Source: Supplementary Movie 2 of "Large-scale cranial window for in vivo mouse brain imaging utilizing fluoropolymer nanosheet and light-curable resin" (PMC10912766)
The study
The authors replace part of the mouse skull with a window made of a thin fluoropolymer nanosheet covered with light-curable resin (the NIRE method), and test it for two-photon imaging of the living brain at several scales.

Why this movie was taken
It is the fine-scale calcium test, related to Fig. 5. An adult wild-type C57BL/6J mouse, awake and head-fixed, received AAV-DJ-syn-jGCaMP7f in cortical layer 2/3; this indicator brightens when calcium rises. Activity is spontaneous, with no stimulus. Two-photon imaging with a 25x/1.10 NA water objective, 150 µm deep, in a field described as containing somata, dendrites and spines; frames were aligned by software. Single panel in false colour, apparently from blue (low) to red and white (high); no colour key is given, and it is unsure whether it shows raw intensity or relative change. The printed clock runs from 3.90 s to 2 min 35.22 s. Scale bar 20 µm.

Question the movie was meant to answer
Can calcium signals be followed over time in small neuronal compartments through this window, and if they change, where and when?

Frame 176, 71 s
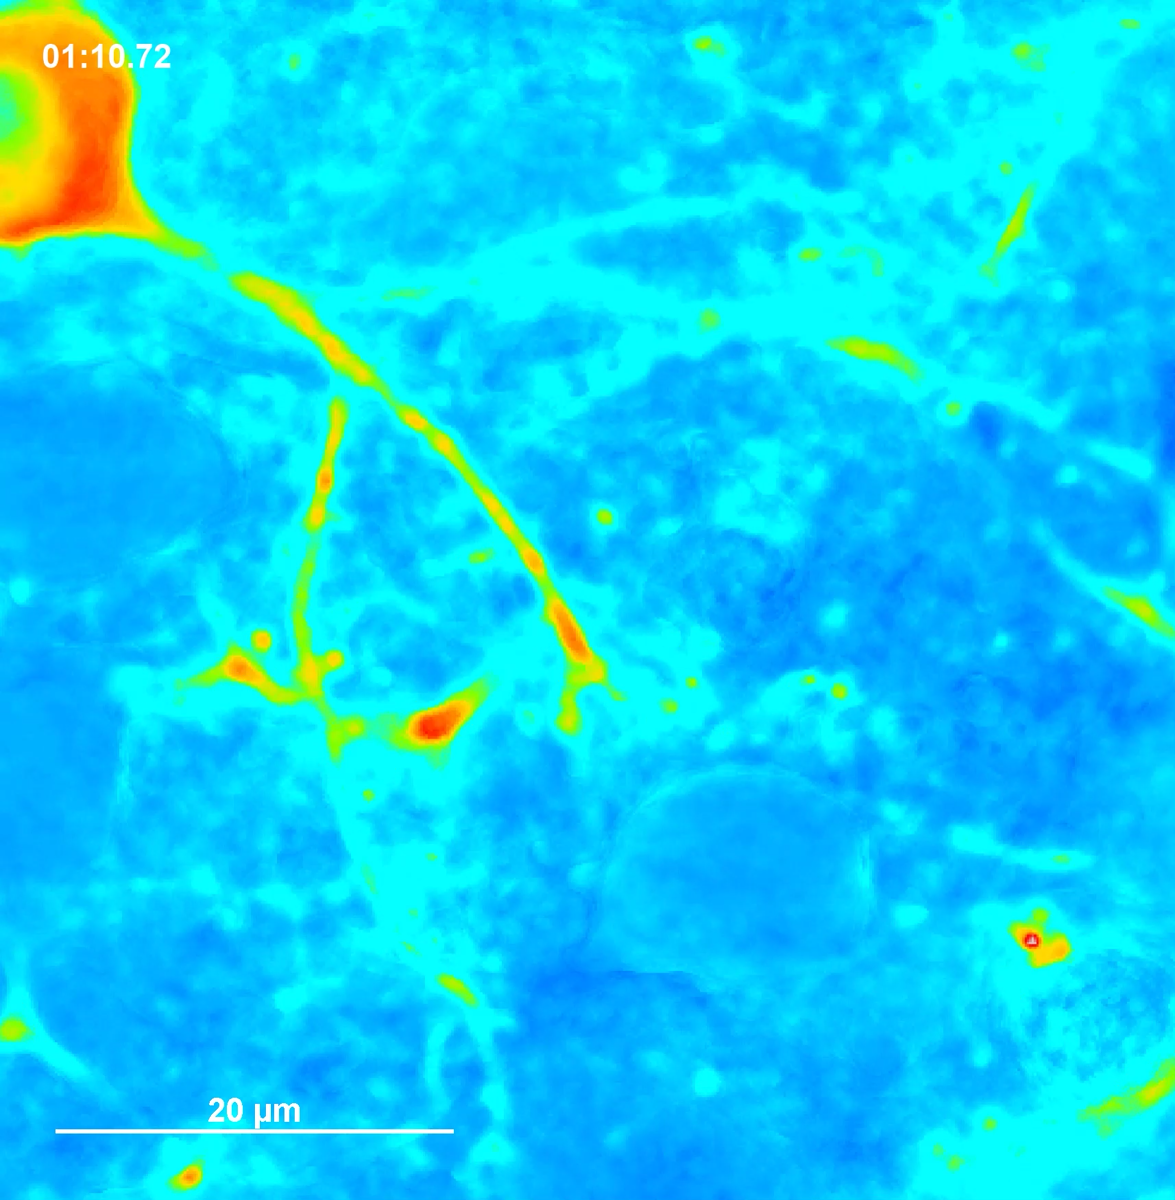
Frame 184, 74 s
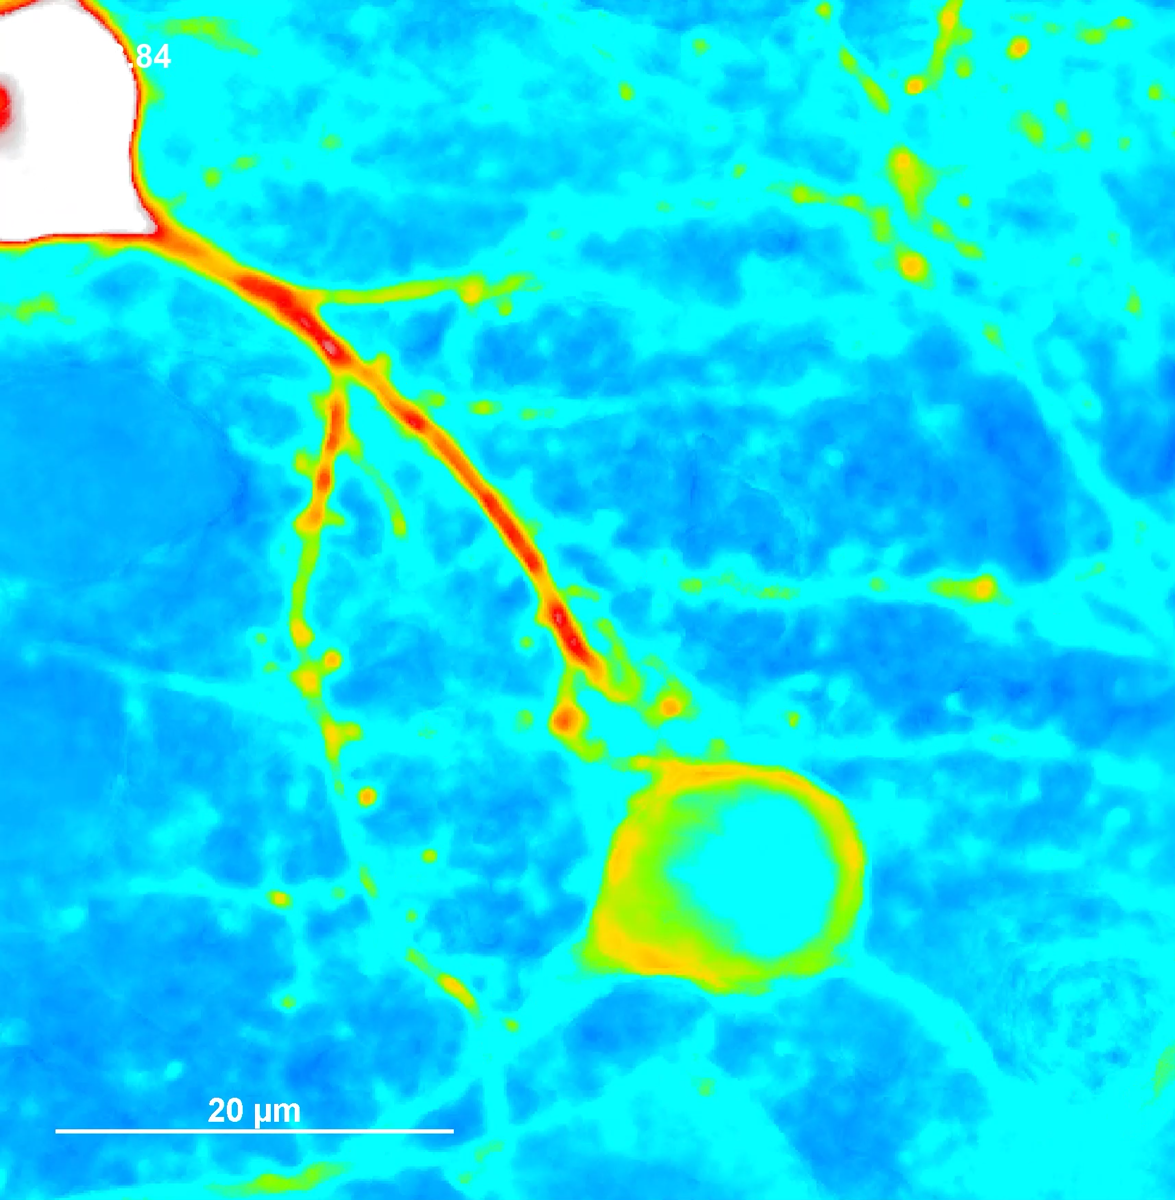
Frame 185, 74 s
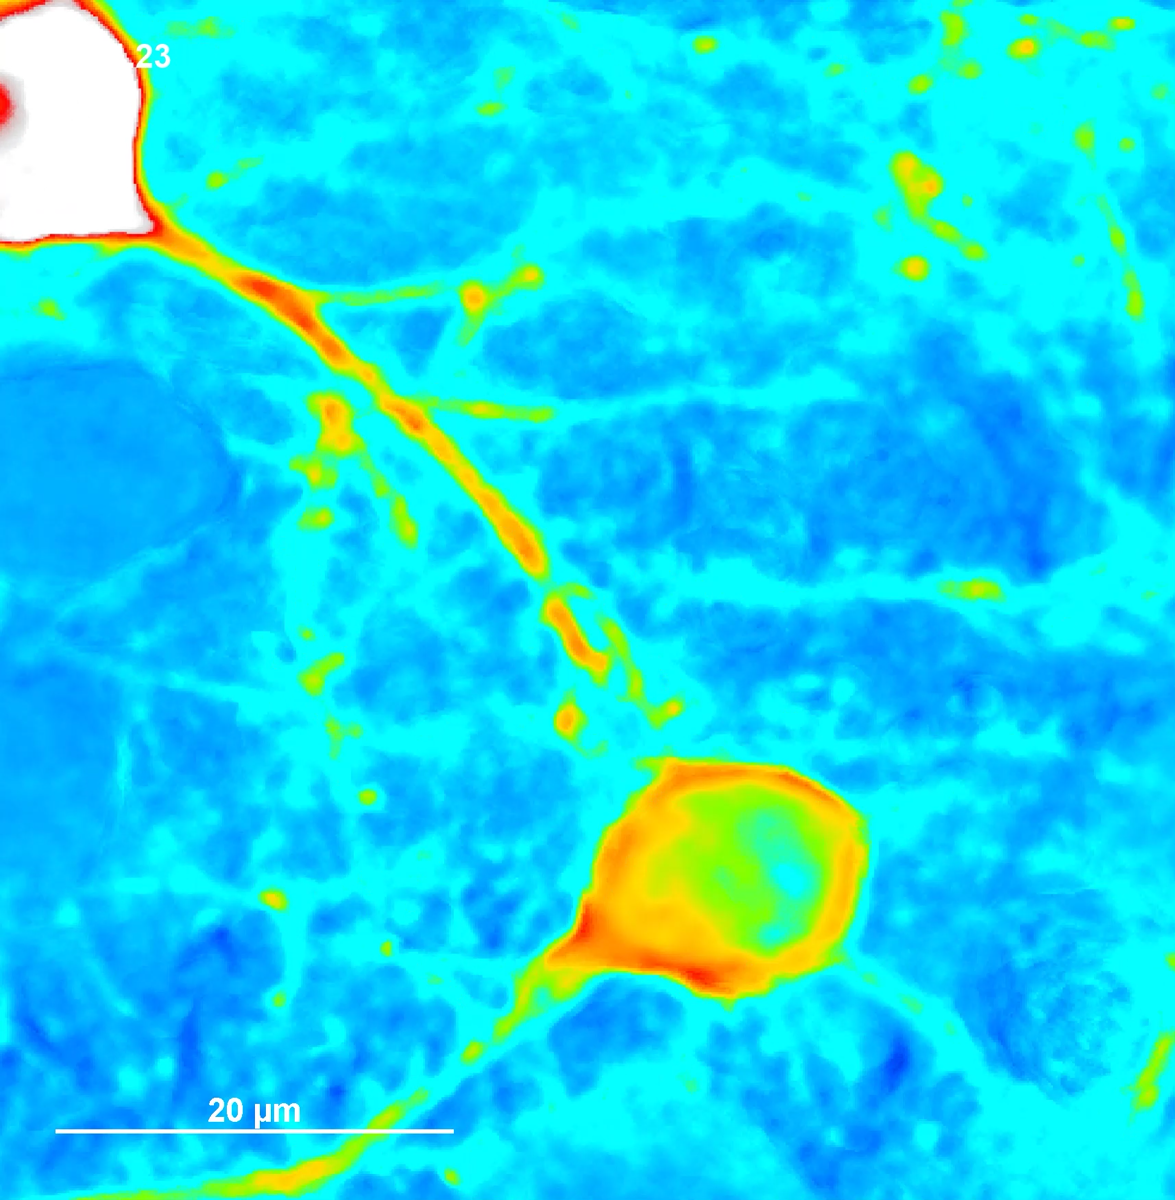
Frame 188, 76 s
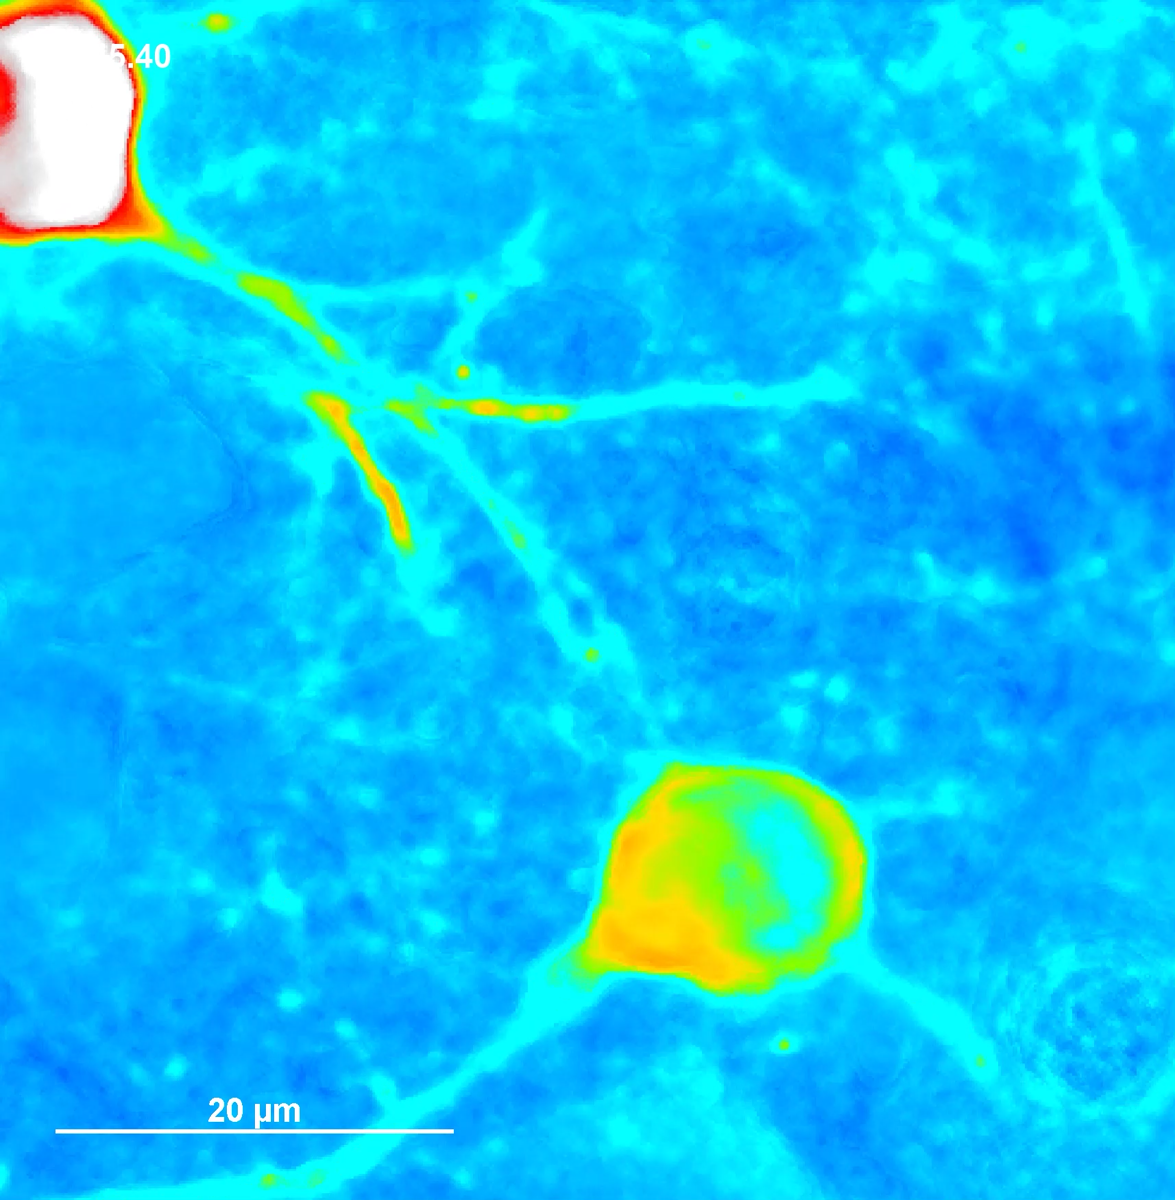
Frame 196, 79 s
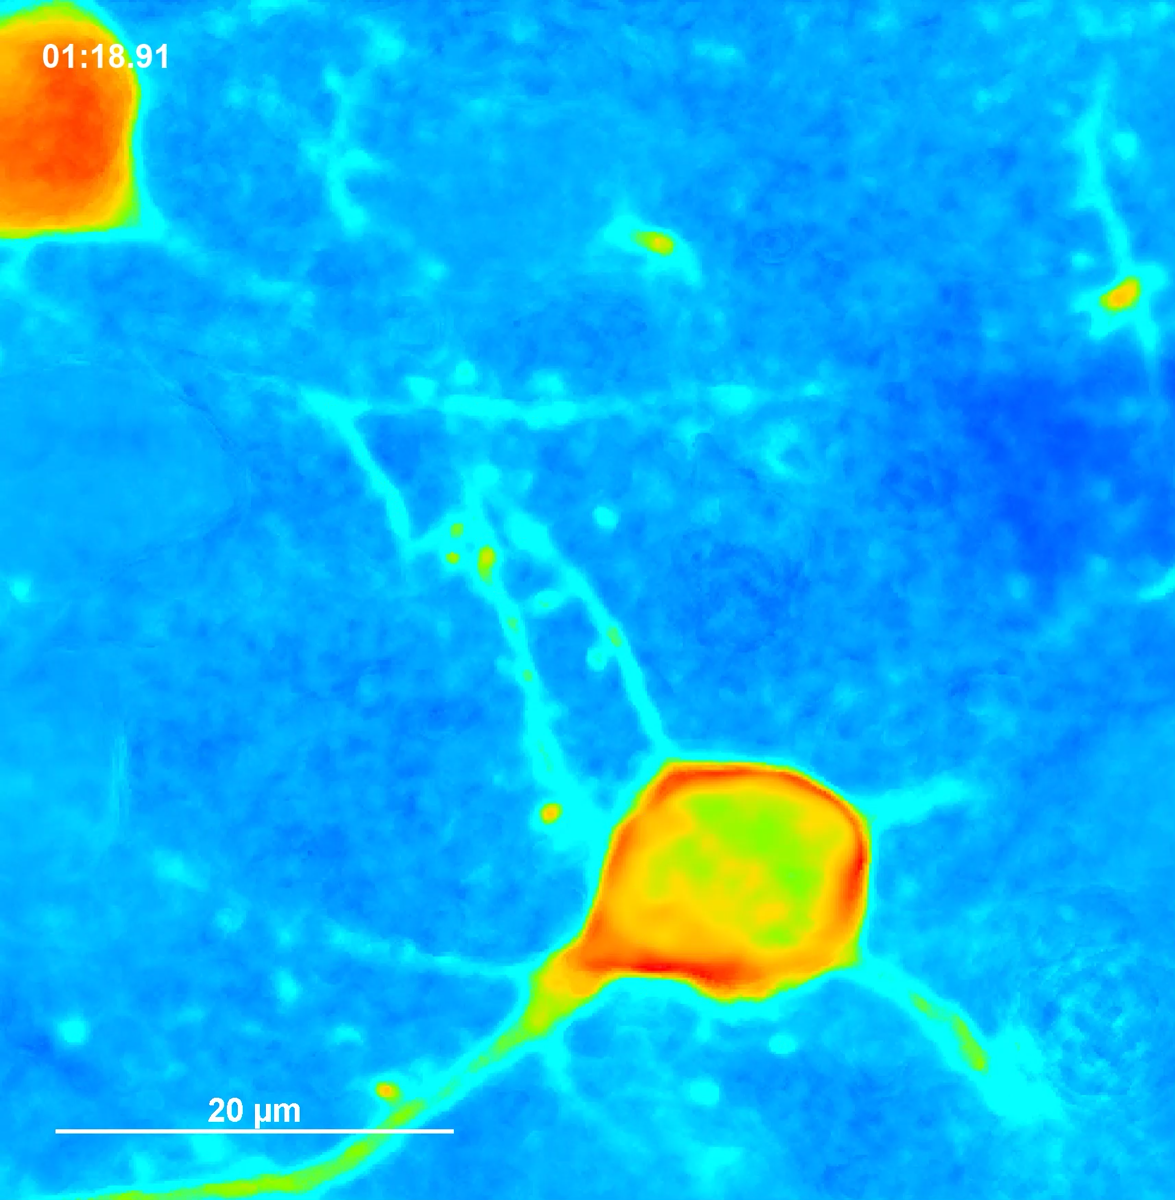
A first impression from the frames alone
A second co-active set: three small neurite sites up to about 40 µm apart light up together without any in-view soma consistently firing with them. Seen: all three sites are bright together at 71 s, at 99-101 s and again at 140 s. At 80 s the left and lower-right sites are lit, while the middle one is hard to separate from the end of the soma-less branch. All three are absent at 33, 86, 112 and 155 s. The notes treated these spots separately, as local events or other neurites. Inference: they could be plane crossings of one axon or one dendritic arbor, or separate spines and boutons sharing input. The first soma is active at 71 s but quiet at 140 s, so they are not simply its back-propagated signal.

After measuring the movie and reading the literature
Scattered neurite spots fire as one unit
Three bright neurite spots 11 to 42 µm apart lit up together in 12 of 12 events outside a network burst, most likely because they are pieces of one neuron whose cell body lies outside the imaged plane.

What cannot be tested comes first: no z-stack, sparse label or recording links these sites to one cell, so the joint firing is seen and the shared neuron is inferred.

The three sites do fire together, and more often than the first reader saw. I converted the false colour to approximate ΔF/F with the key in Fig. 5; recovered peak times at three of the paper's ROIs agree with its printed traces to within about 2.7 s. Outside the network burst there are 12 events. The left, middle and right sites each join 12 of 12 and show no private peak, though the event at frame 233 is weak. Left and right, 42 µm apart, correlate at 0.97; shifted traces never exceed 0.37. Event amplitudes covary at 0.90-0.97 over 11 events without frame 233.

A correlation map adds an upper-right and a lower-left piece, which join 11 of 12 events each. They were chosen by correlation, so their high values are not independent. A side branch at upper right covaries less in amplitude (0.44-0.70) and is uncertain. The upper-right piece looks like a spiny dendrite, which speaks against an axon, though the three original sites do not show clear spines.

The simplest reading is one neuron: its dendrites cross the plane at several places, its soma lies outside, and each event is global. Back-propagating spikes are the likely but untested cause. The reader's plane-crossing option is favoured over separate spines or boutons.

Measurements against a single scaled signal: the middle site decays about twice as slowly and correlates less; the right spot's two puncta change ratio from 0.18 to 1.49; and between events correlation falls to 0.32, so identity rests on 12 events. No visible soma is the source. The first soma is silent in 7 of 12, but 4 of its 8 onsets coincide with the set (p=0.002, uncorrected), so different cells can align here.

The paper shows some sites lit in Fig. 5b but plots and discusses none. Figs. 3 and 4 and the supplements add nothing. Its other movies cannot test this.

The biology is known. The nearest paper, PMC6974354, finds same-neuron branches correlated at about 0.92, with under 3% branch-specific events. PMC6821494 finds mostly global events, and PMC12121936 warns that one cell appears as scattered ROIs. What is new is only this instance, and a caution against counting these spots as independent.

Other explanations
1) One axon with boutons, about 6%. For: synchrony, no visible soma. Against: UR's spine-like protrusions, thick branching L and M. Not excluded for R alone.
2) Dendrites of different neurons under common drive, about 8%. For: soma 1 coincides in 4 of 8. Against: that overlap gives whole-trace r of about 0.1, whereas the sites are 12 of 12 with covarying amplitude.
3) Separate spines or boutons sharing input, about 3%. For: R's puncta vary. Against: L, M look like shafts; no private events.
4) Back-propagation from soma 1, under 1%: silent in 7 of 12 events (onsets 13, 36, 62, 166, 347, 368, 421).
5) The lower-left soma of the burst as parent: one onset (frame 247) against 14 in the set, under 1%.
6) Motion, neuropil or display artefact, about 1%: stable alignment, r unchanged after background subtraction, peak times agree with the printed traces.

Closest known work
PMC6974354 (opened), nearest: layer 5 apical tufts, awake mouse V1. Same-neuron branches r 0.92 on average, a branch of another neuron 0.13 in its example; branch-specific events under 3%; spine-only signals also seen. Same: high r, rare private events. Differs: sparse label and reconstruction proved identity; layer 5, GCaMP6.
PMC6821494 (opened): most dendritic transients coincide with global events, L2/3 included; soma or trunk was imaged.
PMC12121936 (opened): branches leave and re-enter the field, so one cell appears as disconnected ROIs; groups them by correlation. Same caveat.
PMC5686812 (opened): L2/3 dendrites and spines, awake; no such grouping in passages read.
PMC6664352: seen in search only.
Left as new: only that this unplotted group exists in this movie.

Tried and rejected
Reader's refutation test (no better than chance timing): failed to refute, L-R 0.97 against shift maximum 0.37.
One event carrying it: dropping any one leaves L-R 0.961-0.969.
Event 233 as leverage for amplitude: removed, L-R still 0.97.
Background carrying it: between events L-R 0.32.
Delay between sites: none at 0.39 s.
Soma 1 or the lower-left soma as source: rejected; soma 1's partial coincidence kept as uncorrected.
UR2 as a secure member: withdrawn.
Uniform scaling inside R: rejected, limited by clipping and tiny ROIs.
Block 240-280 drift value: registration failure, ignored.

